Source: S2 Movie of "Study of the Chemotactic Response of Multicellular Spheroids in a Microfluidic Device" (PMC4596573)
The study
The authors build an SU-8 microfluidic device with a central collagen-filled microchamber between two lateral channels, set up a gradient of fetal bovine serum (FBS) across it, and film how human cancer cells behave when embedded as multicellular spheroids or as isolated cells.

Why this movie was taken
It is the isolated-cell experiment, for comparison with spheroids. Single cells of the human oral squamous carcinoma line OSC-19 are embedded in collagen type I hydrogel in the central microchamber. Brightfield, no fluorescent marker. Single panel: the rows of pillars at left and right separate the chamber from the lateral channels; printed labels mark the 0% FBS side (left, serum-free medium) and the 10% FBS side (right). The chamber is 1000 µm wide by design; no scale bar is visible. 121 frames; the printed clock runs from 00:00 to 30:00, read as hours:minutes, so about 15 min per frame. Kept at 37°C and 5% CO2.

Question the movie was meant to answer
Do isolated OSC-19 cells move in the collagen under a serum gradient, and if so how far and in which directions?

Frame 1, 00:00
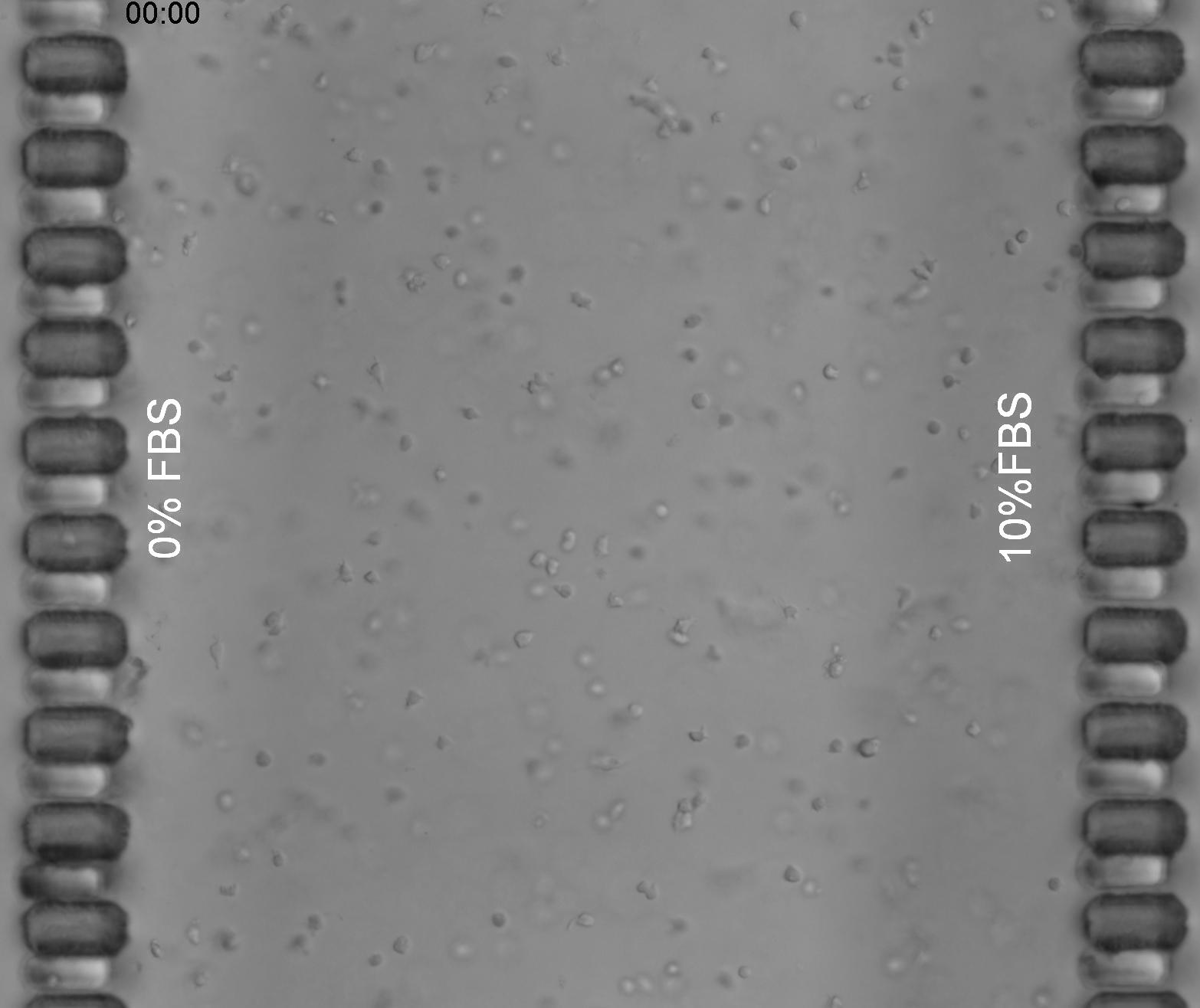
Isolated OSC-19 cells, squamous carcinoma cells of epithelial origin, sit suspended in a collagen I gel that stands in for the stroma such tumours invade. To move through a gel like this, a carcinoma cell generally has to extend actin-driven protrusions, grip fibrils through integrins, pull its body forward by actomyosin contraction, and either squeeze through the pores or cut them wider with proteases. Serum from the 10% side should diffuse between the pillars toward the serum-free side, bringing growth factors and lipids such as lysophosphatidic acid, which can promote survival, motility and, if cells read the slope, directed migration. The gradient itself is invisible here, so the cells' behaviour is the only readout. The test is whether cells without the neighbours they would have in a spheroid move at all, and whether their paths are biased toward serum.

At the start the cells are spread through the whole chamber, with no crowding toward serum. They lie at many depths, hence the blurred ones. Many of the sharply focused cells are not round: on the serum-free side, in mid-chamber and on the serum side they are angular or carry short tails and spikes, so some grip on collagen probably formed before filming. Blurred cells look round, but their outlines cannot be trusted. Some cells touch in pairs or small clumps, so not every cell is truly isolated. One frame cannot show motion.

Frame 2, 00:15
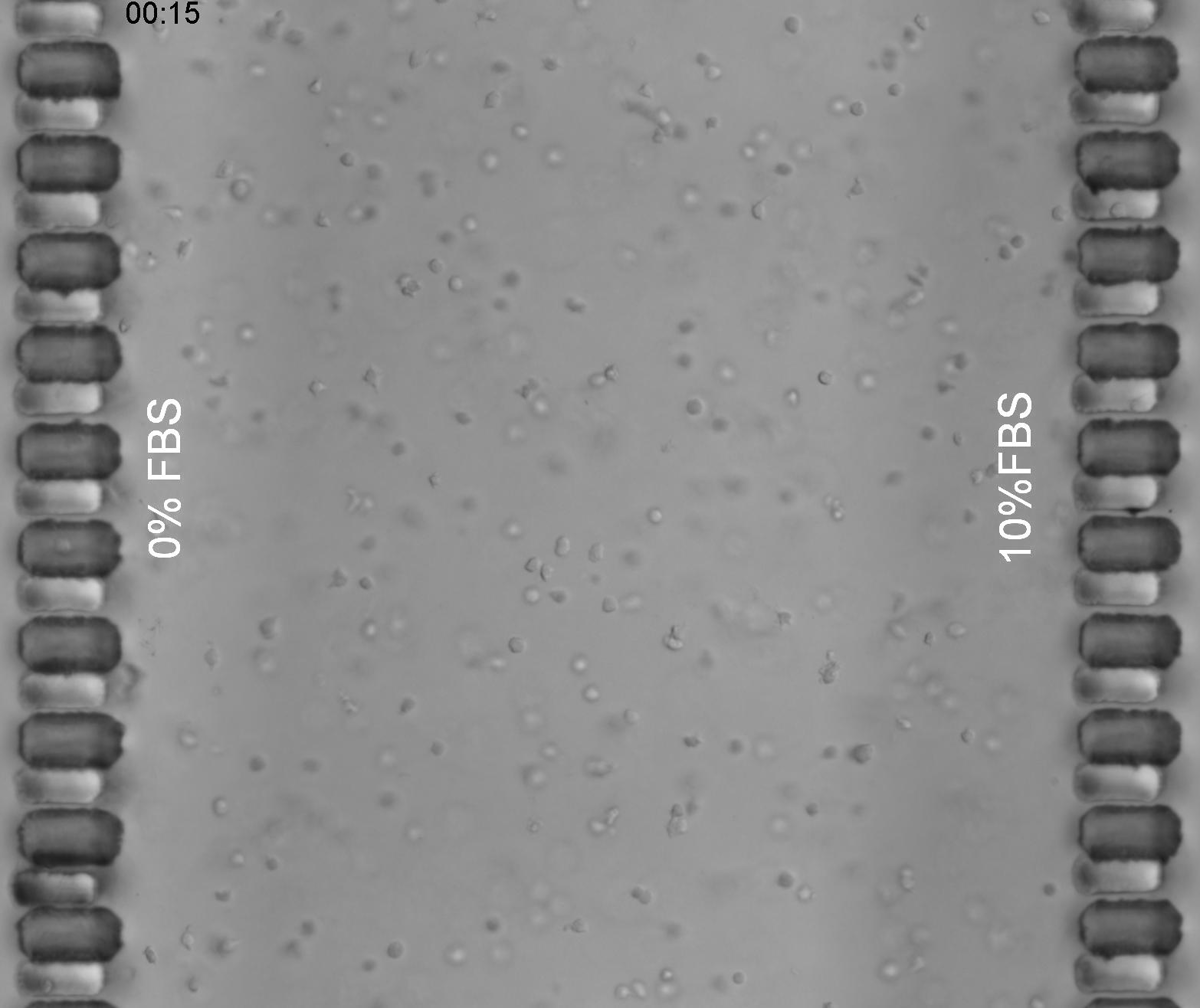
The carcinoma cells are holding their places in the collagen; over these 15 minutes I see no migration toward or away from serum. Cells and pillars shift together by about 7 µm, so that displacement is stage drift, and neighbouring cells keep their spacing.

Several cells are drawing in their edges. Near the serum-free side a thin, tapered cell has shorter tails and a thicker body, and another above it looks rounder. A tailed cell in the lower middle and spiky cells toward serum shorten in the same way. This would fit protrusions that lose hold of collagen and are pulled back by cortical tension, at both ends of the gradient. The focal plane also moves between these two frames, which blurs thin tips, so only cells that stay crisp are good evidence.

Little net movement is unsurprising this early: cells must build integrin contacts before they can pull. Serum proteins typically need hours to diffuse across a millimetre of gel, so unless the slope was set up before filming, distant cells may hardly sense it yet.

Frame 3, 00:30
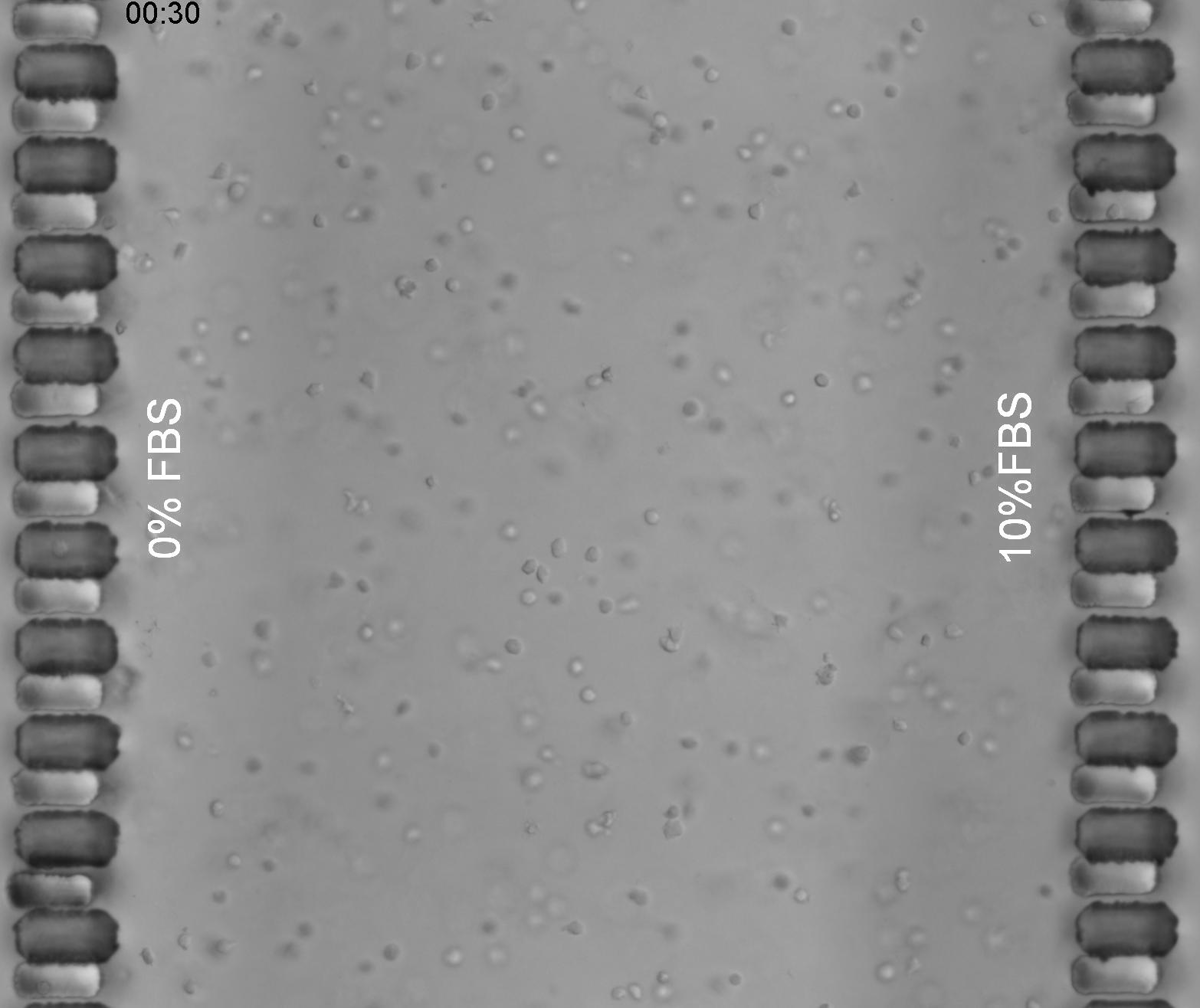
The OSC-19 cells stay where they were embedded. Over these 15 minutes I see no migration up or down the serum gradient, because cells and pillars shift together with the stage and neighbours keep their spacing. Cells close to the 10% FBS side are no more mobile than those near the serum-free side, so serum has no visible effect on position yet.

What activity there is lies in cell shape, and it still runs toward rounding. The tapered cell near the serum-free side is now a compact body with only a small tip, the tailed cell in the lower middle has a shorter tail, and one in the upper serum-side half keeps only a stub. Probably cortical tension is pulling in protrusions faster than new adhesions can hold them. The focal plane is still settling, so slight blur contributes, but cells that remain crisp shorten too. With the same change at both ends of the chamber, nothing here points to a response to serum.

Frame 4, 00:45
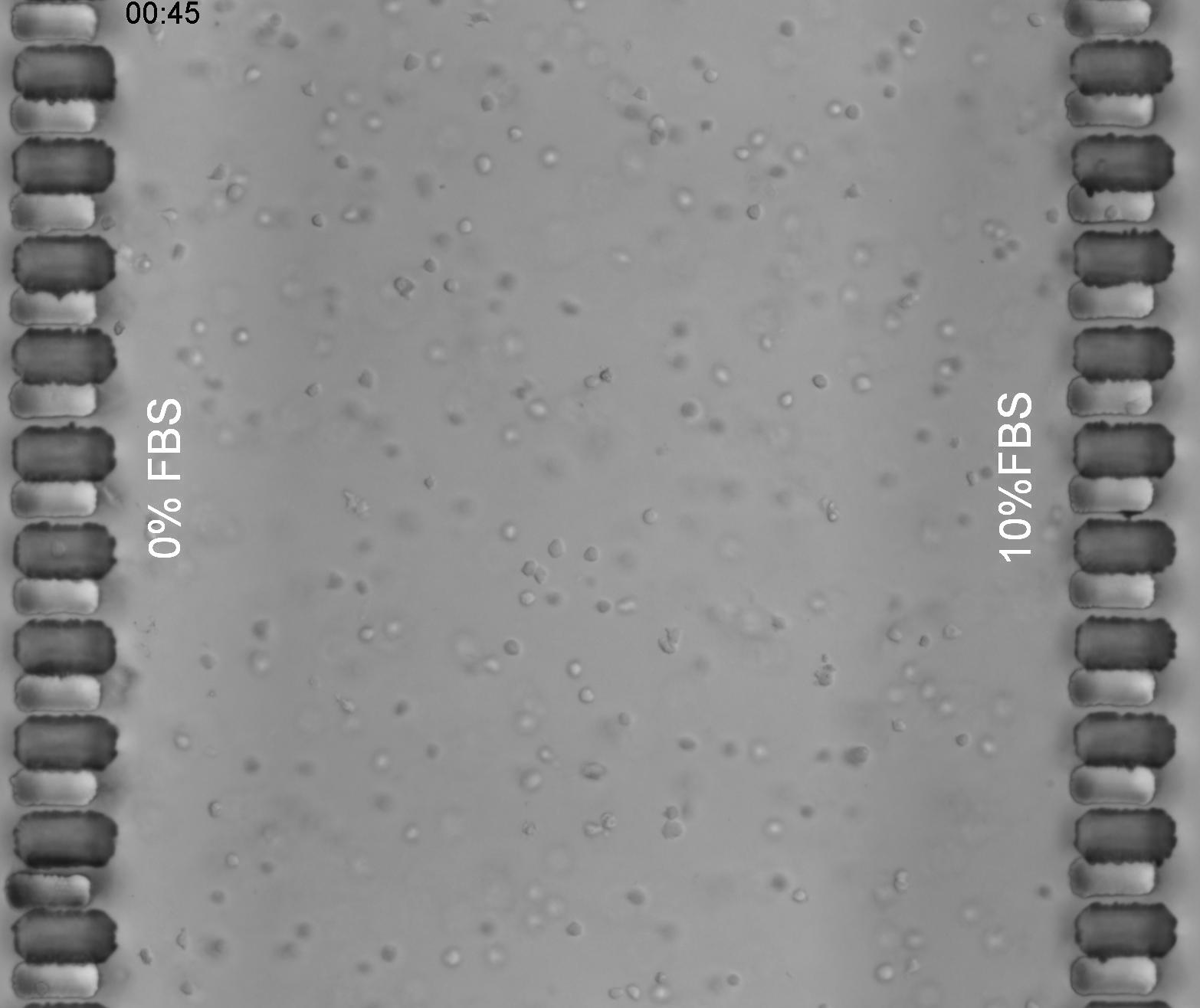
The OSC-19 cells remain held in the collagen, with no visible migration toward or away from serum. Cells on both sides of the chamber keep their spacing from neighbours and shift only with the pillars. That does not prove they are immobile: breast cancer cells in collagen microtissues crawl about 3–6 µm per hour (PMC6190366), so a 15-minute step could be a fraction of a cell diameter and be lost in this comparison.

Rounding is now nearly general. The tapered cell near the serum-free side has become a compact body, the tails of cells in the lower middle and upper serum side are gone, and in the serum-free half a lumpy clump has a smooth outline. So the shapes seen at the start were not firm grips; probably the cortex has pulled in protrusions whose adhesions let go. Slight refocusing helps to hide thin tips, but smooth, crisp cells at both ends suggest that much of the rounding is real.

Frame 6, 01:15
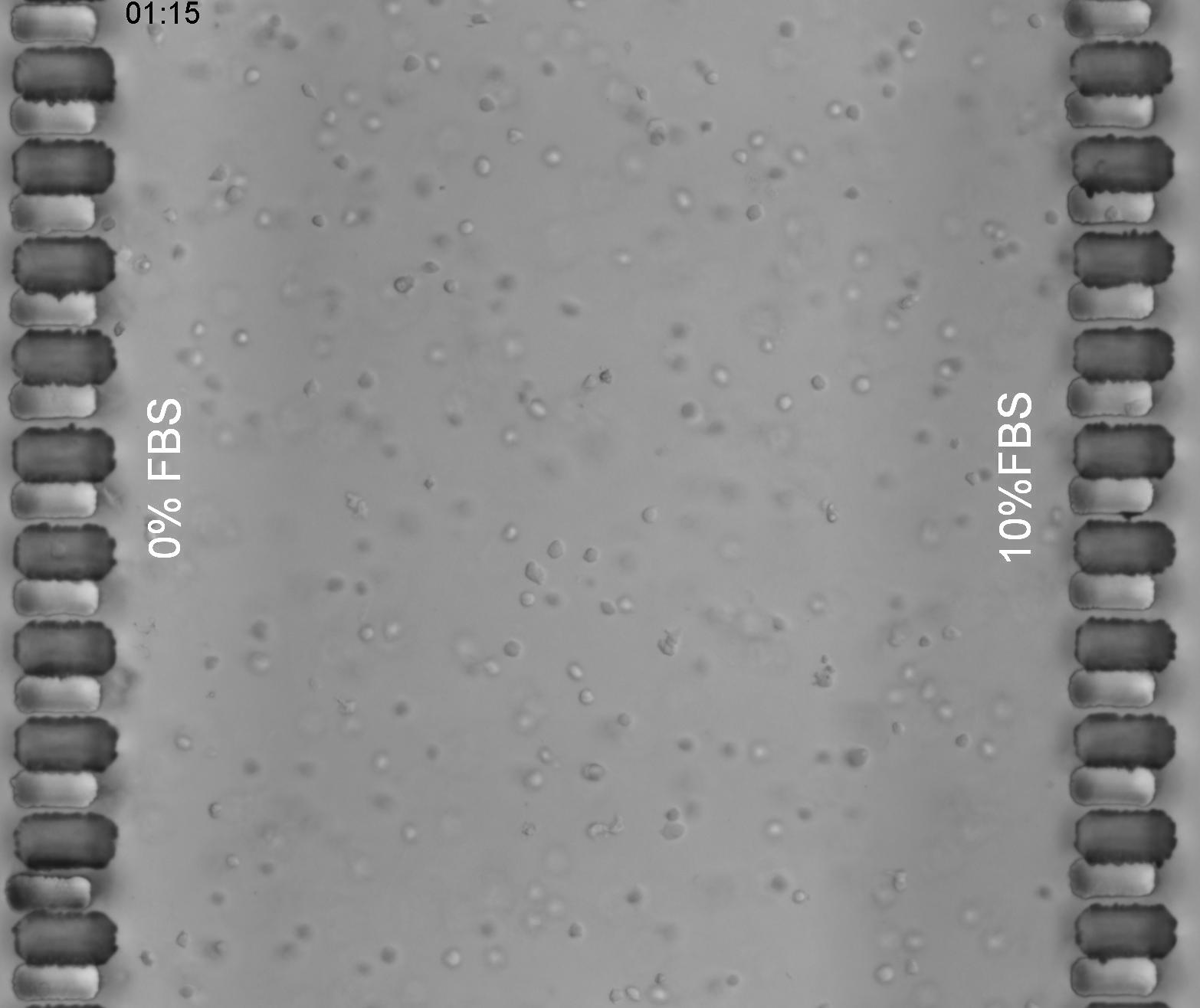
The OSC-19 cells are changing shape more convincingly than they are travelling. In the lower middle of the chamber, two touching cells or lobes have drawn out over this half hour into a longer dumbbell joined by a narrow bridge. They probably are pulling on collagen in opposite directions while still adherent to each other, but one cell stretching, or a late division, could look similar. In mid-chamber, a two-lobed object has become a single tapered body, while an elongated cell near the stretched pair and an angular one toward the serum side have rounded up. Such mixed spreading and rounding would fit actomyosin contraction working against adhesions that are still unstable, though focus may contribute.

Two cells in the serum-free half may have shifted a few micrometres relative to their neighbours, one toward serum and the other away. That is close to the detection limit and gives no sign of a shared direction. Most other cells keep their spacing.

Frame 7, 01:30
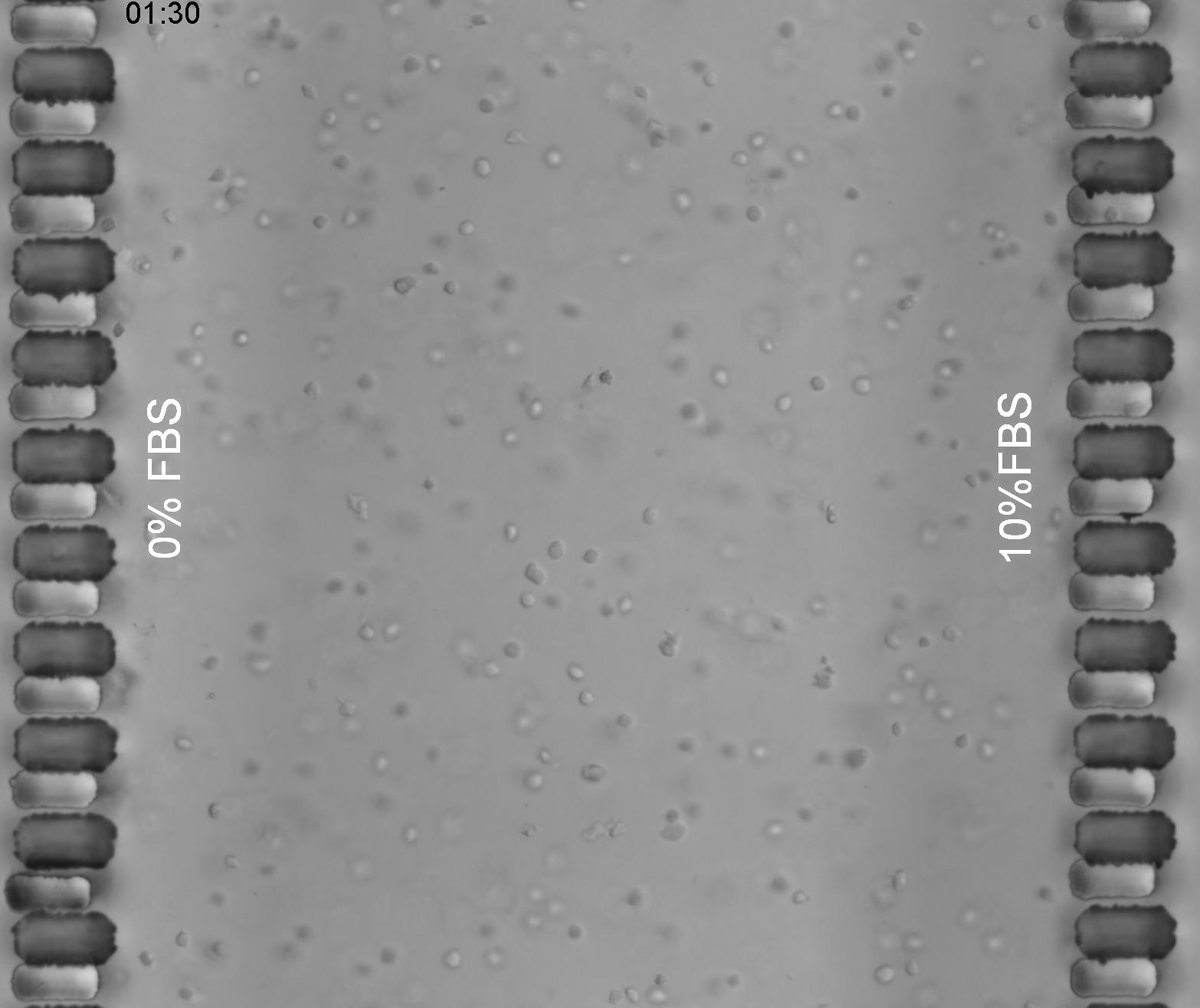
The OSC-19 cells keep remodelling their outlines without yet gaining ground in the collagen. Near the 10% FBS side, cells keep the same spacing from one another and from the pillars, so those likely to meet serum first show no detectable advance toward it.

The stretched pair in the lower middle has not lengthened further. Its lobes look more irregular and the bridge is harder to make out, which would suit blebbing or partial relaxation of tension, but a slight focus change could also hide a thin connection. It gives no firm evidence of either separation or completed division. Higher up, a compact cell in mid-chamber now tapers to a point, while an irregular cell in the serum-free half has become rounder. Probably local actin protrusion and cortical contraction are still competing before adhesions mature. These opposing changes occur away from serum, so they look like basal activity rather than chemotaxis.

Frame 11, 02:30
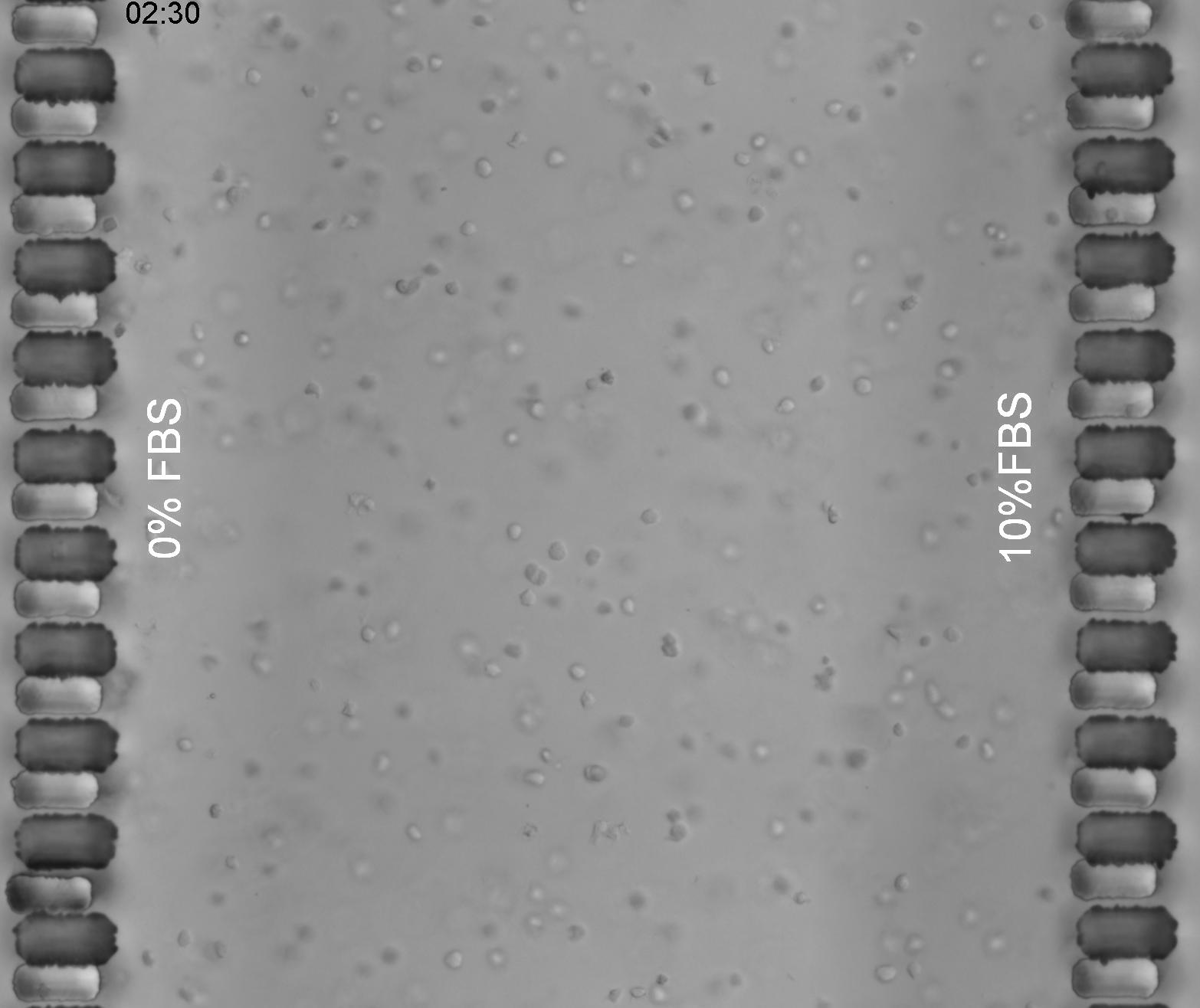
The OSC-19 cells are beginning to polarise their shape, but they still are not travelling through the collagen. In the serum-side half, a compact cell has become angular and then a thin, tapered body by the end of the hour. Just below it, two neighbouring cells have lengthened gradually until they lie almost end to end. This progressive change is more convincing than the earlier flicker in outline, and probably reflects actin protrusion held in place by integrin adhesions as the cells grip fibrils. Slight defocus blurs the lower two, and a rotating cell could also look thinner.

Their long axes are oblique to the gradient, and their centres barely move relative to neighbours, so this is spreading without chemotaxis. Serum may be helping, but cells far from it are changing too. The mid-chamber cell that had become a single tapered body is two-lobed again, so its remodelling was reversible, unless it is dividing. A lumpy cluster on the serum side has become more compact, possibly through contraction or bleb retraction.

